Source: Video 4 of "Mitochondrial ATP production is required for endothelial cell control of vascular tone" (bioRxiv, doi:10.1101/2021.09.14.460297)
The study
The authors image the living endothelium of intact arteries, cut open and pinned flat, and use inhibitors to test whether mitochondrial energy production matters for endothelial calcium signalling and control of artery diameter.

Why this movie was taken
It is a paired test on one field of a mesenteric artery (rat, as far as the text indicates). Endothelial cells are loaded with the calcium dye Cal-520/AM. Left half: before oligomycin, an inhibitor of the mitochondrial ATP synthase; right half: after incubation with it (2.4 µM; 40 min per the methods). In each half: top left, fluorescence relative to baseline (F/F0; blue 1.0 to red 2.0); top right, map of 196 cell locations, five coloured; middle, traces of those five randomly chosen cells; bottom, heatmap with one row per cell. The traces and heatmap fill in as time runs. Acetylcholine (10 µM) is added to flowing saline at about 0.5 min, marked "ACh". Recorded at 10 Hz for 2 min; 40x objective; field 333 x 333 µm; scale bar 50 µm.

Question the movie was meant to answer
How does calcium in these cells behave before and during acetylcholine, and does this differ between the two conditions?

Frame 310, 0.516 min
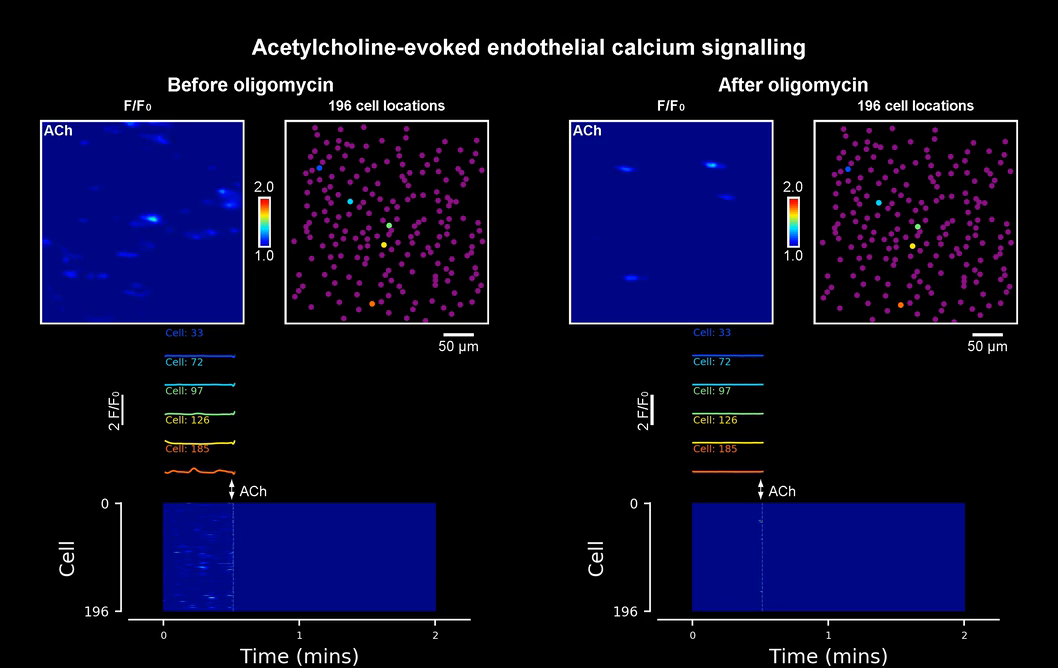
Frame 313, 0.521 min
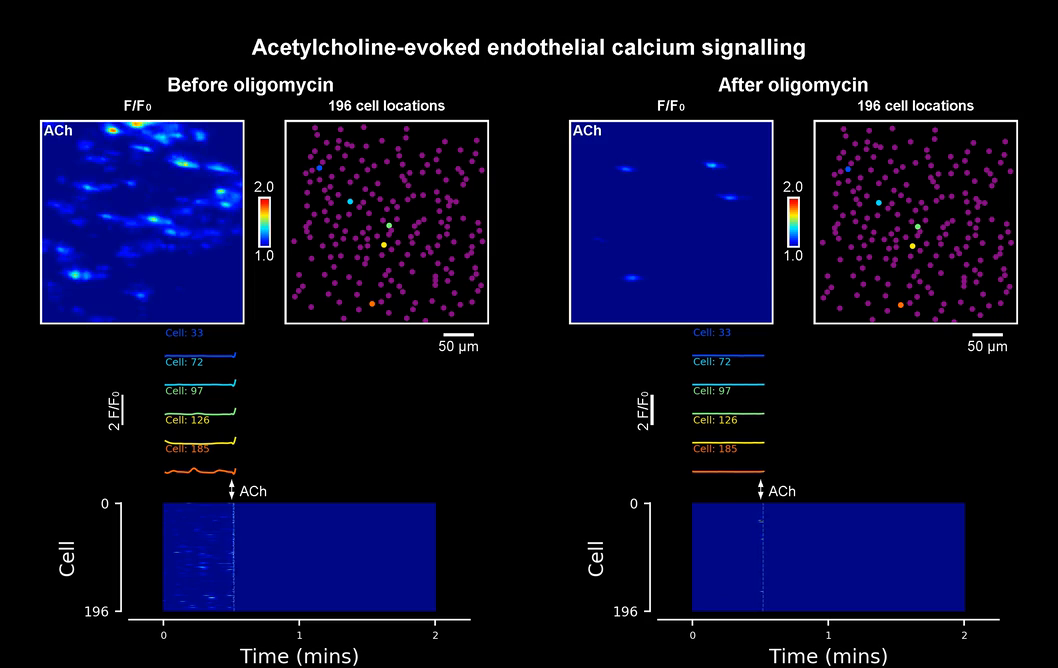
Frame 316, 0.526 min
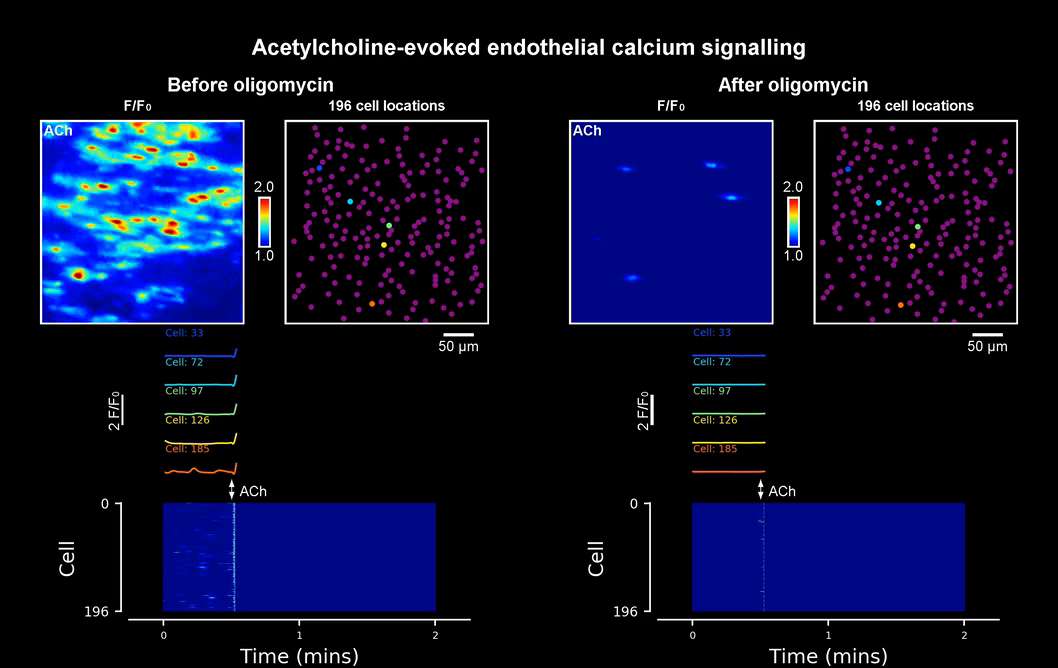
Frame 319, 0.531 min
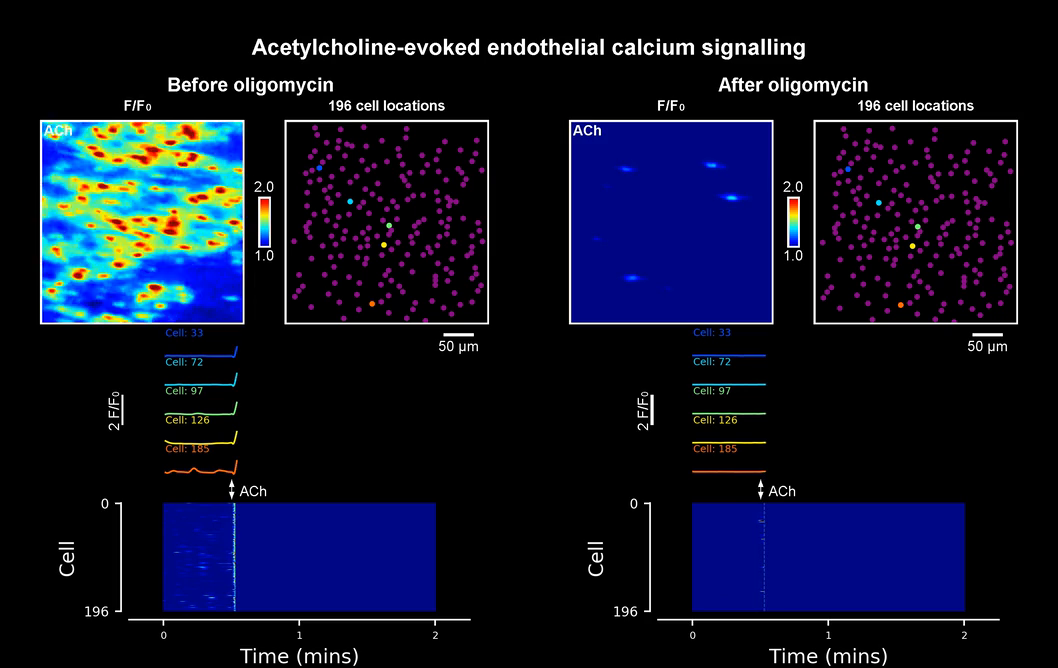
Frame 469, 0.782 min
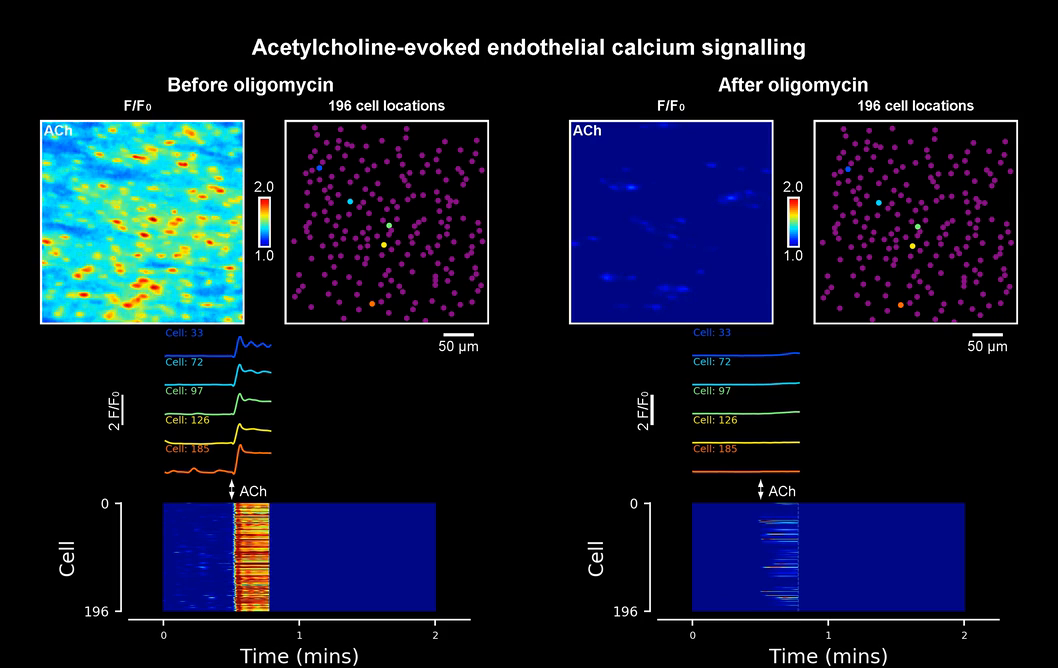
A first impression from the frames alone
Two kinds of residual response after oligomycin: a few fast, strong transients and many slow, weak ramps. Seen: a few isolated cells brighten within about a second and later fade, whereas cells 33, 72 and 97 creep up over roughly ten seconds by about a tenth of their control peak, with no sharp upstroke. The same cells had a steep upstroke before oligomycin. Inference: this is not just a scaled-down response. Most surviving signals seem to have lost the regenerative (calcium-amplified) phase of IP3-receptor release and become graded, while a minority still cross threshold. That would fit lost ATP support of IP3 supply or IP3-receptor opening; ATP is known to potentiate IP3 receptors. Slow calcium entry without release, a small focus shift or light from neighbours could also give slow ramps.

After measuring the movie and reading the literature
Leftover calcium responses range from fast to slow
After mitochondrial ATP synthesis is blocked in one rat artery, the few measurable calcium responses to acetylcholine differ in speed: of 23 cells bright enough to time, 8 rose within 2 seconds, 9 took more than 4 seconds and 6 lay between, with no proof of two separate types.

The decisive tests, calcium-free saline and IP3-receptor block, were not done in this experiment, so why the leftover responses differ cannot be settled here. What follows is what can be seen.

Acetylcholine normally makes nearly every endothelial cell in this field jump in calcium. After oligomycin, which blocks the mitochondrial ATP synthase, little is left. The slow ramps the first reader noted are real: 3 of 5 displayed traces rise by 0.11-0.16 F/F0, about a tenth of control, and take 13-15 s to reach 90%. Quick rises are also real. Of 23 cells that can be timed in the image, 8 rise within 2 s, 6 in 2-4 s and 9 more slowly.

Whether these are two kinds is unproven. Three datasets prefer one broad distribution, but they would often miss two classes (power 28-78%), and smoothed image data leaned the other way. Stronger cells do tend to rise faster in the image and in Video 5, though not in the heatmap.

The movie itself can mislead. Its image panel hides weak signals. Two of the five right-hand traces match the cell at the opposite end of the list, suggesting reversed labels, while two others do not fit this. Comparing cells 33 and 72 before and after is therefore unsafe.

Slow rises recur in an isolated sheet, 23 of 72 spots in the 9 s after acetylcholine against 1 of 72 before, without any rise under 3 s. After direct release of caged IP3, responses are smaller at 4 of 4 sites and slower at 3 of 4. That suggests a fault at or after IP3 binding, without excluding calcium entry. The effect is not general: the source paper shows a small slow mean rise in coronary vessels but almost nothing in cerebral, renal or mouse mesenteric vessels.

Graded weakening of IP3-driven release is my best explanation, at about 55%. The regenerative step was not measured. Residual amplitude went with earlier control onset (rho -0.37), which recalls the sensitive cells seen at low agonist dose (PMC4836367), but the difference in medians is 0.4 s.

Figs 5C, 6B and 7C already plot this mixture, and the nearest paper is the published version of the study (PMC9909368). What remains new is small: rise times put on residual responses that the authors counted with a derivative test, which may overlook slow ones. The next test is rise rate against amplitude from raw traces in calcium-free saline.

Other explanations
1. Slow calcium entry as the source of the ramps (about 20%). For: TRPV4 influx survives oligomycin and slow influx is described as separable from fast IP3 events. Against: slow rises also follow caged IP3 (3 of 4 sites), though release could itself trigger entry.
2. Two discrete classes, as first proposed (about 15%). For: smoothed image fits, faster rise in stronger cells. Against: three one-component fits, with limited power.
3. Light or calcium from neighbours (about 4%). 19 slow responders are no nearer fast cells than others (54.97 v 52.08 um, p 0.79). In Video 5, off-sheet pixels rose by 2.9 grey levels against a median cell of 66, so haze of about 0.04 could feed its weakest ramps.
4. Focus or drift (about 3%). Non-responders stay flat, but raw F is not shown in the main movie. The signal sits where control F/F0 was brightest (0.0073 v 0.0003), which is not a true cell-free test. Video 5 drifts +0.01 per 10 s.
5. Uneven ACh arrival (about 3%). Control t50 does depend on position (rho 0.35), but over fractions of a second.
Display floor and label order affect reading, not the existence of the traces.

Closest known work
Nearest: PMC9909368 (opened, passages), the published version of this study. Same ACh/oligomycin data; it separates slow influx from fast IP3 events for TRPV4 activation, and I found no such split for ACh. Left as new: only measured rise times for the residual ACh responses, which its preprint already plots.
PMC4836367 (opened, passages): low ACh recruits a few sensitive cells, with wide latency that narrows with dose. Same heterogeneity; differs in varying dose, not ATP.
PMC6341391 (opened, passages): rotenone and CCCP reduce basal IP3 signals; store content unaffected by oligomycin alone. No residual kinetics in passages read.
PMC8930994 (not opened, abstract): ATP potentiates IP3 receptors; plausibility only.
PMC6891240 (not opened, abstract): hydrogen peroxide inhibits ACh calcium rises in the same tissue; different agent.

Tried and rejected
Nearest-colour heatmap decoding failed on blended rows; replaced by summed RGB, not linear for the reddest rows, and 108 pixel rows for 196 cells mix neighbours. Two positions under the ACh caption removed. A cluster at rate/amplitude about 0.8 is a smoothing ceiling. Responders are not spatially clustered (35.6 v 36.2 um, p 0.43). Raised rows 104 of 108 not claimed: bleed between rows. Video 5's 61 of 70 or 65 of 72 over the whole recording dropped in favour of 23 of 72 v 1 of 72, because of drift and haze. Video 1 not opened (diameter).

